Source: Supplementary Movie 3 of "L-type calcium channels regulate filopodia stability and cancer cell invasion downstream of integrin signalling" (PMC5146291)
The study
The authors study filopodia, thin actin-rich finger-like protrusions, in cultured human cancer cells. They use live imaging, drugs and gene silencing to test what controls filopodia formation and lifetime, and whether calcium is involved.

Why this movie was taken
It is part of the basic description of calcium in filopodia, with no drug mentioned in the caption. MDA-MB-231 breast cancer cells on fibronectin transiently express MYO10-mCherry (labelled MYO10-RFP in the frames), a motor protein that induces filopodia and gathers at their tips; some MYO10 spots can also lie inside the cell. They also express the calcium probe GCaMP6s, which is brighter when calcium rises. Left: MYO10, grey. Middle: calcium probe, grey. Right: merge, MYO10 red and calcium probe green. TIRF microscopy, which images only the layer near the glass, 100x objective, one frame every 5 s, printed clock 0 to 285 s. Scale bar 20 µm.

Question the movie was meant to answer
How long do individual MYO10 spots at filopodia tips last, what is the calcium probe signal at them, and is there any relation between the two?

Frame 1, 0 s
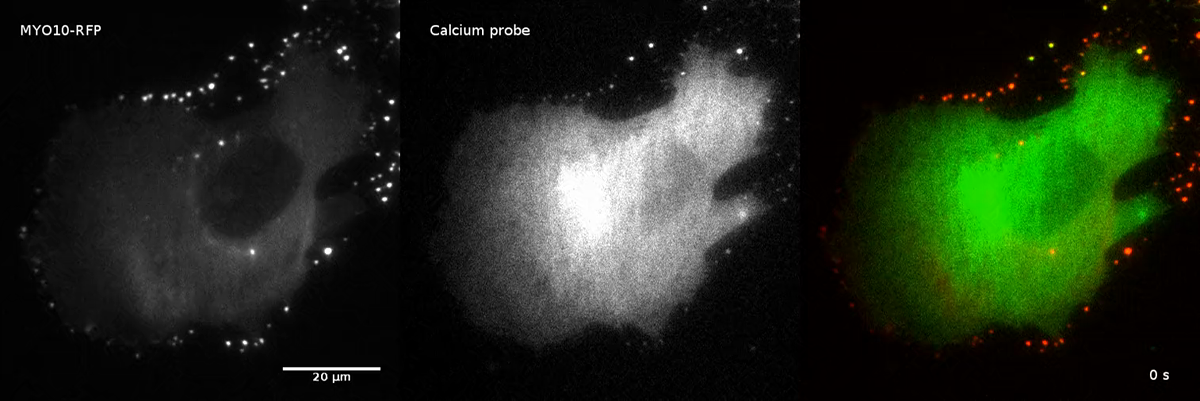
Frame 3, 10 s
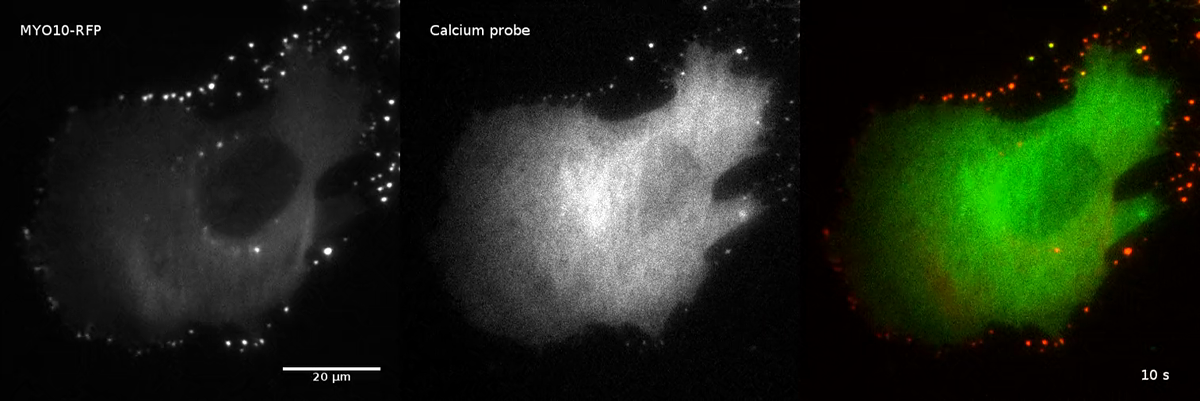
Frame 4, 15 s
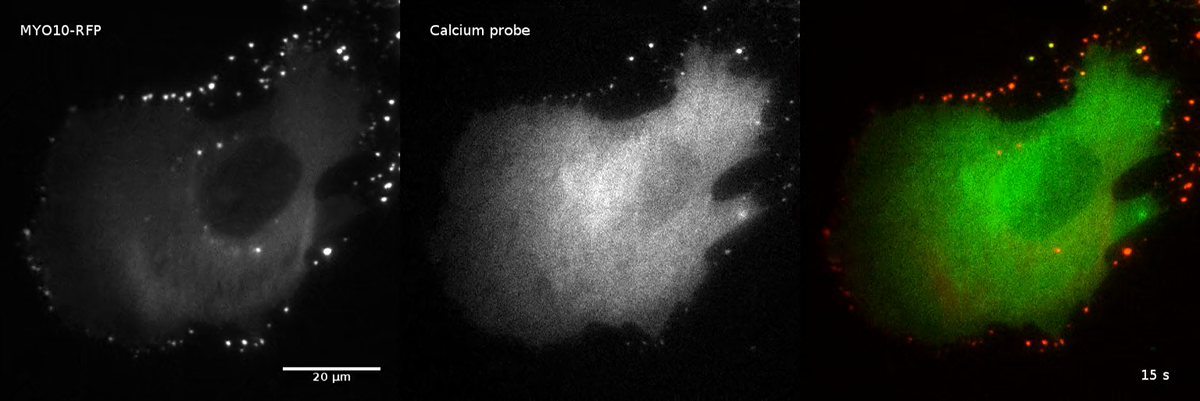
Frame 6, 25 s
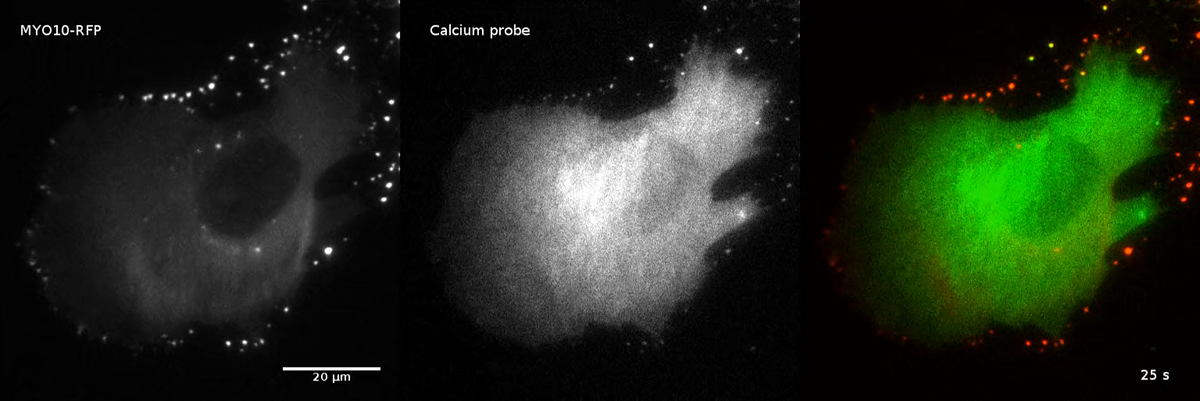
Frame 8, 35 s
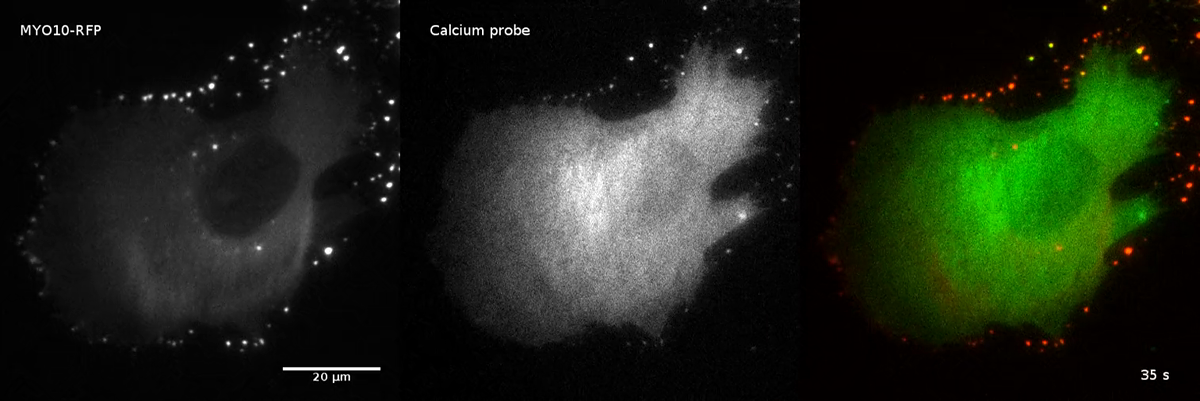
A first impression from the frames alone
The brightest tips stay fixed and bright and ignore every cytoplasmic pulse, so they may be isolated compartments. Seen: the probe-bright tips keep nearly the same positions and remain strong from 0 to 285 s, through pulses near 0, 30 and 50-55 s and through the later decline. No connecting shaft is resolved. Known: extracellular calcium is far above cytosolic calcium, and GCaMP6s saturates at modest levels. Inference: these tips may be partly or fully cut off from the cell body, for example as retraction-fibre ends or membrane remnants left on fibronectin, where entry exceeds removal and keeps the probe near saturation. That would explain brightness, long life and lack of coupling together, without calcium being what stabilises them. Local channels in connected filopodia are the competing explanation, and display saturation could hide small changes.

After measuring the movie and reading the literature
Bright filopodia tips ignore cell calcium pulses
In one cancer cell, three finger-like protrusion tips with a very bright calcium probe stay put and do not follow calcium pulses in the cell body, but some dimmer tips ignore them too, so this does not show that the bright tips are cut off, and whether they are still connected is untested.

Whether the bright tips are cut off was not tested by any movie: there is no bleaching, membrane dye or volume marker. What can be tested is whether they stay still and ignore the cell body.

They do, in one cell. Three of three bright tips beyond the upper edge shift by about 0.1 um or less in 285 s while the margin retreats 1-2 um. Body pulses are shared by all ten patches measured and not by MYO10, so they are not flicker. Using unclipped pixels, the pooled slope against body pulses is -0.01 (null SD 0.10), and an injected 0.6-fold pulse is recovered as 0.59. Each tip alone excludes 0.6.

This does not single out the brightest tips. Of 20 tips with flat MYO10, none has a significantly positive slope, but only eight, including five dimmer ones, are quiet enough to exclude 0.6. In the DMSO movie eight of nine exclude it, and one has a positive slope, 0.49 with null SD 0.18. Two of the three bright tips also fade by about 15%, and a fourth bright spot near the protrusion may be coupled or contaminated. Weak coupling is therefore common among measurable tips here and is not evidence of severing.

Other tips show more. One still tip per cell changes strongly with constant MYO10: a 5.5-5.8-fold rise here, and in DMSO a rise to 93 from 14-25 followed by partial recovery, reaching about 2 um along a process. The second is the tip with the positive slope, so its autonomy is incomplete. One bright DMSO tip rests and then moves 5.25 um, ending closer to the cell, as an attached filopodium would. Two of two tips left by a retreating edge kept most of their signal, which fits attached fibres and early remnants alike. All this is in other tips, so attachment of the original three remains an inference at about 55%; detached remnants, extra probe, debris and probe saturation remain possible.

The paper shows this cell in Fig 4a and reports more signal at stable tips, with GFP, Fluo-4, integrin, Src and blocker data, but only as averages or stills. Fig 1d shows tips brightening with the body after a channel activator, so autonomy is not absolute. Tip calcium independent of the main cytoplasm is known in growth cones (PMC3907062). What is left is the same behaviour in cancer-cell MYO10 tips, in two cells, with mechanism untested. Bleaching one bright tip would decide.

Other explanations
(1) Physically cut-off retraction-fibre ends or migrasome-like remnants with near-saturated probe: about 20% for the three tips. FOR: 3 of 3 fixed, highest probe/MYO10 ratios, no visible shaft, margin moving away, ratio rises weakly with distance here (rho 0.34, p 0.005). AGAINST: distance trend reverses in DMSO (rho -0.32, p 0.006); 5 dimmer tips are equally uncoupled; 2 of 3 decline. Not excluded: the deciding test was not done.
(2) More probe protein or swollen tip volume rather than higher calcium: about 12%. FOR: ratio cannot separate amount from calcium. AGAINST: the paper's GFP control shows no average stable/unstable difference (Fig 4b), but it is an average and there is no volume marker here.
(3) Two-colour autofluorescent debris: about 6%. FOR: fixed and bright in both channels. AGAINST: large one-channel changes at (168,391) and DMSO (65,186), which are other tips.
(4) GCaMP6s saturation in an attached tip, or display clipping, hiding coupling: about 7%. Clipping tested with unclipped pixels and unclipped dimmer tips; probe saturation untested.

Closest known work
Nearest: PMC3907062 (opened, passages): in Xenopus growth cones, filopodial calcium entries, largely starting at the tip, are independent of growth-cone transients. Same principle. Different: neurons, STIM1/TRPC1, fast transients. Left as new: the same independence in MYO10 tips of cancer cells, with minutes-long levels, in 2 cells.
PMC5146291 (source, opened): stable tips have more signal, dependent on L-type channels; does not test coupling or continuity.
PMC9414478 (opened, passages): store-operated entry and filopodia prevalence; no single-tip traces in passages read.
PMC9950420 (opened, passages): migrasomes form on retraction fibres and can detach; no calcium recording in passages read.
PMC10585809 (opened, passages): macrophage filopodial tip vesicles are shed; no tip calcium imaging in passages read.
PMC11527427 (opened, passages): Myo10 crowding at tips.
PMC5904127 (not opened; title and opening only): GCaMP perturbs L-type channels, a caveat.

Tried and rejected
Display clipping as cause of flat traces (unclipped pixels and 5 unclipped dimmer tips agree). Illumination or focus flicker as cause of body pulses (MYO10 does not share them). Stage drift. Automatic shaft detection (null contaminated; discarded). Distance from the edge as a marker of isolation (opposite sign in two movies). The first DMSO average (29 tips, slope 0.12 +/- 0.07) is replaced by a stricter count requiring flat MYO10 (9 tips, mean 0.005, SEM 0.085). The apparent loss of DMSO (363,235) in a fixed window was movement, shown by tracking. DMSO (51,228) is unusable as one history: the tracker switched neighbours.

